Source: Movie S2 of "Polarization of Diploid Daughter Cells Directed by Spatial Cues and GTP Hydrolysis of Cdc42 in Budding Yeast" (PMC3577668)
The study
The authors combine live-cell imaging and mathematical modeling to ask how diploid (a/α) daughter cells of Saccharomyces cerevisiae choose where to polarize and bud, and what spatial landmarks and regulators of the GTPase Cdc42 do in it. A daughter has a proximal pole (the side where it was joined to its mother) and a distal pole (the opposite end).

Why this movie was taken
It shows living diploid cells lacking both copies of RGA1, which encodes a GTPase-activating protein for Cdc42. The same field is shown twice, in grey: left, Gic2-PBD-RFP (a tdTomato fusion), a reporter for active, GTP-bound Cdc42; right, Cdc3-GFP, a septin that marks the time and site of cytokinesis. Spinning-disk confocal, maximum projections of Z-sections 0.4–0.5 µm apart, one image every 2 min at 23–24 °C; 22 frames. No clock or scale bar is visible in the frames seen. Movie S3 has the same caption; this one is identified by file number.

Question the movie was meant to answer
Without Rga1, where is active Cdc42 relative to the septin signal and the poles of the daughter cell over time?

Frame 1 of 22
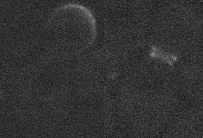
A diploid daughter yeast cell must choose one cortical site for its next bud, and the GTPase Cdc42 marks it by becoming locally active and recruiting the machinery that polarizes actin and secretion. From other work, bipolar landmarks label the poles (Bud8 distally, Bud9 proximally) and act through the GTPase Rsr1 and the Cdc42 activator Cdc24; diploid daughters usually bud first at the distal pole. Rga1, which promotes GTP hydrolysis by Cdc42, is known to keep Cdc42 off at the old division site (PMC7328677). With both RGA1 copies gone, the movie tests whether active Cdc42 can now appear at the proximal pole, beside or within the septin-marked site.

At this moment the cell appears to be large-budded and not yet separated. Cdc3 forms a compact band across the neck, brighter at its edges, as expected for a septin collar seen side-on; its paired end spots may mean that it is splitting for cytokinesis, but the noise leaves this uncertain. Gic2-PBD lines a broad crescent of cortex away from the neck, roughly the distal half of the bud, so Cdc42-GTP is spread there rather than focused. No enrichment at the neck is detectable. Cell outlines are barely above background, but faint cytoplasmic Cdc3-GFP shows a larger cell, the mother, on the other side of the neck, so the crescent lies in the bud.

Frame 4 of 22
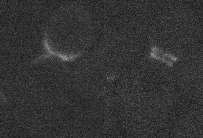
Active Cdc42 switches poles in the daughter during these roughly 6 minutes. Gic2-PBD begins to appear faintly near the neck while the distal crescent persists; both poles are clearly labelled at about 4 min, and by 6 min the distal signal is gone and the proximal one strong. The distal crescent briefly reaches farther down one flank at about 2 min, but the flank between the two sites stays near background while both are lit. Cdc42 therefore probably switches off distally and is activated anew proximally, perhaps through competition for shared regulators such as Cdc24, rather than one cap sliding around.

The proximal signal overlaps the Cdc3 site and spreads beyond it up the daughter's flank, with a fainter limb on one side of what is probably the mother. It is brightest toward the two ends of the neck and weaker between them, so activation may begin at or around the ring's edge. Cdc3 is resolving into two parallel bands over the same minutes, favouring ring splitting at about cytokinesis. Missing Rga1 could permit this activation. Some redirection to the neck at division is normal: in the companion wild-type movie a daughter loses her distal cap for about two images and shows a faint neck patch, much weaker than the cap.

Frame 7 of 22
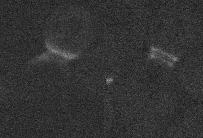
Active Cdc42 stays at the daughter's proximal pole and draws in toward the division site over these 6 minutes. Gic2-PBD gradually loses its limb up the daughter's flank, so the broad cup shortens into a straighter band only slightly wider than the septin rings. No distal signal returns. Activation is therefore probably sustained near the neck and lost farther out, perhaps through positive feedback involving Cdc24 and the scaffold Bem1, while other GAPs act elsewhere. Whether that feedback already works this early in G1 is disputed from other work (PMC7328677).

Cdc3 now forms two resolved parallel bands, strengthening the reading that the septin collar has split and the cell is at or just past cytokinesis. Matching the faint cell outlines in the two views leaves an error approaching half the ring spacing, so Gic2-PBD could lie along the daughter-side ring or between the rings. Either fits a missing Rga1 block at the old division site, but this side-on projection cannot separate inside from beside the ring. The mother keeps a weaker zone of active Cdc42 on her cortex next to one edge of the neck.

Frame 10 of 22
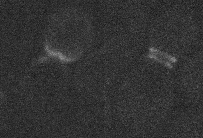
Active Cdc42 is held at the daughter's proximal pole for another 6 minutes, with no distal site returning, so the switch of poles now looks sustained rather than a brief pulse at division. Gic2-PBD still spans about the width of the septin rings and keeps its nearly straight shape, as expected while a flat septum holds the two cells together. Its brightness evens out along the bar: the ends, earlier somewhat brighter than the middle, no longer stand out, while Cdc3 keeps the bright ends of a ring seen side-on. Active Cdc42 has probably filled in across the membrane disc enclosed by the daughter's ring, where Rga1 would normally suppress it, though the change is modest and the projection cannot prove it.

Both septin rings persist at nearly constant spacing, so neither has disassembled. The mother's adjacent zone is weaker than the daughter's; a second faint limb has come up at the other edge of her neck, although its strength varies between images. Faint cytoplasmic Gic2-PBD outlines the rounded daughter, while the mother's cytoplasm is much dimmer although Cdc3-GFP is similar in both cells. The daughter probably simply contains more reporter, so their zones cannot be compared directly by brightness.

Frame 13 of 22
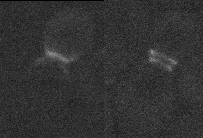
Active Cdc42 stays at the daughter's proximal pole through these 6 minutes, now about 18 minutes after it first became conspicuous there, and nothing reappears distally. The Gic2-PBD band remains nearly straight, which fits a flat septum with the cells still pressed together.

Gic2-PBD forms a continuous bar, without the bright end spots that Cdc3 shows as a ring seen side-on. That favours Cdc42-GTP spread across the membrane disc inside the old division site, where Rga1 would normally suppress it. The alignment of the two views is too uncertain to say whether the bar follows the daughter-side ring's plane or the gap between the rings.

Faint limbs flank both edges of the neck on the mother, so she probably also keeps weak activation there. Both Cdc3 rings persist with little change in spacing, and no new septin structure marks a bud site yet.

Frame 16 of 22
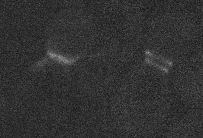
The daughter keeps active Cdc42 at her proximal pole for another 6 minutes, about 24 minutes in all, with no distal site reappearing. That duration makes a brief redirection of polarity at cytokinesis a less complete explanation, and fits a site that sustains itself when Rga1 is absent. The Gic2-PBD bar remains continuous and about as wide as the septin ring. Its faint extensions up the daughter's flanks vary between images, so I would not read them as real spreading.

The mother's weak activation is mostly one-sided again, as it was when it first appeared. Gic2-PBD fades at one edge of the neck but stays, about as strong as before, along her cortex on the other. Competition for limiting polarity factors might favour one zone beside her neck, though the weaker limb has come and gone near background.

Both Cdc3 rings persist but dim by roughly a quarter, through early disassembly, bleaching or tilt. They hold their spacing for most of the interval and then move about 15% farther apart in its last image, so the two cells have probably begun to pull away from each other. No new septin structure has formed. The two views shift relative to each other, so inside versus beside the ring remains unresolved.

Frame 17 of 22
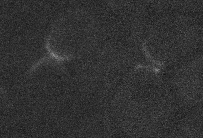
The daughter abruptly breaks away from her mother, within 2 minutes after a long stretch of near-parallel septin rings. The two Cdc3 rings swing apart into a V, staying close at one edge of the neck and opening at the other, so the cells hinge around a last attachment. Chitinase and glucanases secreted from the daughter are known to digest the septum (PMC4951512); turgor probably then snaps the weakened wall open.

Active Cdc42 goes with the daughter. Her Gic2-PBD bar becomes an arc bowed toward the mother, as expected if her flat septal face rounds out once freed. The arc turns with the daughter-side Cdc3 ring, strengthening its assignment to her proximal pole, though inside versus beside the ring remains unresolved. No distal site appears.

The mother's one-sided zone persists along her cortex near the opened edge. Both Cdc3 rings lose about a third of their signal and the daughter's Gic2-PBD about a quarter in this single image. A joint loss that sudden is more likely tilt or focus as the cells swing than septin disassembly or bleaching.

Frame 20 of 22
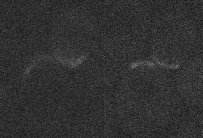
The daughter keeps active Cdc42 at her proximal pole while her connection to the mother loosens further. The cells hold their V for about 4 minutes, then shift abruptly within one image. The two Cdc3 rings now lie almost end to end, and the daughter's sits to one side rather than above the mother's. The old hinge has therefore probably failed or rolled, perhaps as the remaining septum gave way under turgor. The mother's ring now bows outward, as expected if her septal face is rounding out.

Gic2-PBD moves with the daughter's ring through this jump and stays within roughly its span, so Cdc42-GTP belongs to her old division site rather than to mother-daughter contact. About 32 minutes on, this supports a self-sustaining proximal site without Rga1. Its broader, dimmer look could reflect tilt or motion between the Z-sections.

The mother's flank signal dips while the V is held and then returns to about its earlier level, so her zone is weak but lasting. No distal site or new septin ring appears.

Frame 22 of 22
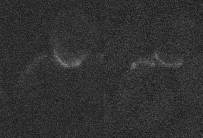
The daughter still keeps active Cdc42 at her proximal pole, about 38 minutes after it first clearly appeared there, and her old septal face is now clearly rounded. Gic2-PBD sharpens over two images into a continuous cup bowed toward the mother, and the daughter's Cdc3 ring bends into a matching curve. Turgor acting on a face no longer held flat by the septum probably explains this shape. The sharp recovery supports tilt or motion, not loss of Cdc42-GTP, as the cause of the earlier diffuse look.

With approximate panel alignment, the cup spans the whole Cdc3 ring, with faint extensions beyond. That is strong evidence for activation overlapping the old division site, where Rga1 normally blocks it, though some may lie just outside. The mother's zone persists as a weak arc only a little dimmer than before; it runs along her flank up to her own ring and may overlap it. Neither a distal site, a new septin ring nor a bud appears by the end, so the movie does not show whether this site buds.

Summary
A yeast daughter chooses a bud site by concentrating active Cdc42 at one patch of cortex. From other work, activators such as Cdc24 sustain the patch, and Rga1 keeps Cdc42 off at the old division site (PMC7328677). In this cell without Rga1, Gic2-PBD first lines the distal half of the bud while Cdc3 forms one collar at the neck (0 min). By about 6 min active Cdc42 has switched to the proximal pole, with a brief overlap of both sites and a dark flank between them, which suggests new activation there. By 12 min Cdc3 is clearly two parallel rings, so the cell is at or just past cytokinesis, and Gic2-PBD has narrowed to a nearly straight bar about as wide as the rings. By 18 min the bar has lost its brighter ends, as if filling in across the division site, and it persists through 30 min, when the rings begin to move apart. At 32 min the cells hinge apart, probably as the septum is digested and turgor snaps it open. The proximal zone travels with the daughter's ring and ends as a rounded cup (42 min). No new septin ring or bud appears.

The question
In this cell, active Cdc42 begins at the distal pole, then moves to the daughter's proximal pole around cytokinesis and stays there about 36 minutes, overlapping the old septin ring. The switch falls between frames 1 and 4; frames 7 and 13 show a sustained bar at the split rings. Frames 17 and 22 are most telling, because the zone turns with the daughter's ring and then spans it, so it belongs to her old division site.

The movie answers partly. Location by pole is clear. Activation within the ring is well supported, but side-on projection and approximate panel alignment cannot exclude some beside it. In the companion wild-type movie a daughter shows only a brief, faint neck patch before her distal cap returns, so a lasting proximal site is not simply normal cytokinesis. Yet a second cell without Rga1 (Movie S3) keeps a distal cap throughout, so losing Rga1 permits proximal polarization and does not force it. No bud confirms the choice here.

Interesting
1. The daughter's poles briefly coexist before the distal one is lost. This could mean competition for a limiting activator, or separate timed shut-off and activation. Confidence is moderate, at 2-min sampling. Image Cdc24 or Bem1 faster, and test whether extra copies prolong the overlap.

2. The mother also keeps weak Gic2-PBD near her division site, first at one edge of the neck, then at both, then mainly at one, and it lasts to the end. Daughter-specific factors might make the daughter's zone stronger, but her cytoplasm also carries several times more reporter although Cdc3-GFP is similar in both cells, so the difference may be reporter supply. Confidence is moderate that the mother's zone is real, low for any difference in activity. Quantify many pairs relative to cytoplasmic reporter, with and without Rga1.

3. The daughter's active zone keeps its place through abrupt separation and rounding of the septal face. It may therefore be held by cortical landmarks or feedback and not need contact with the mother. In companion movies, daughters lacking the distal landmark Bud8, with or without Rga1, also switch to the proximal pole, so a weak distal cue may be another route to this choice; from other work the proximal marker may need to mature before it works well (PMC3764181). Confidence is fairly high for persistence, low for mechanism. Measure Bud8 at the distal pole of rga1 daughters that switch and of those that do not, compare rga1 mutants lacking Bud9 or Rsr1, and block septum digestion.

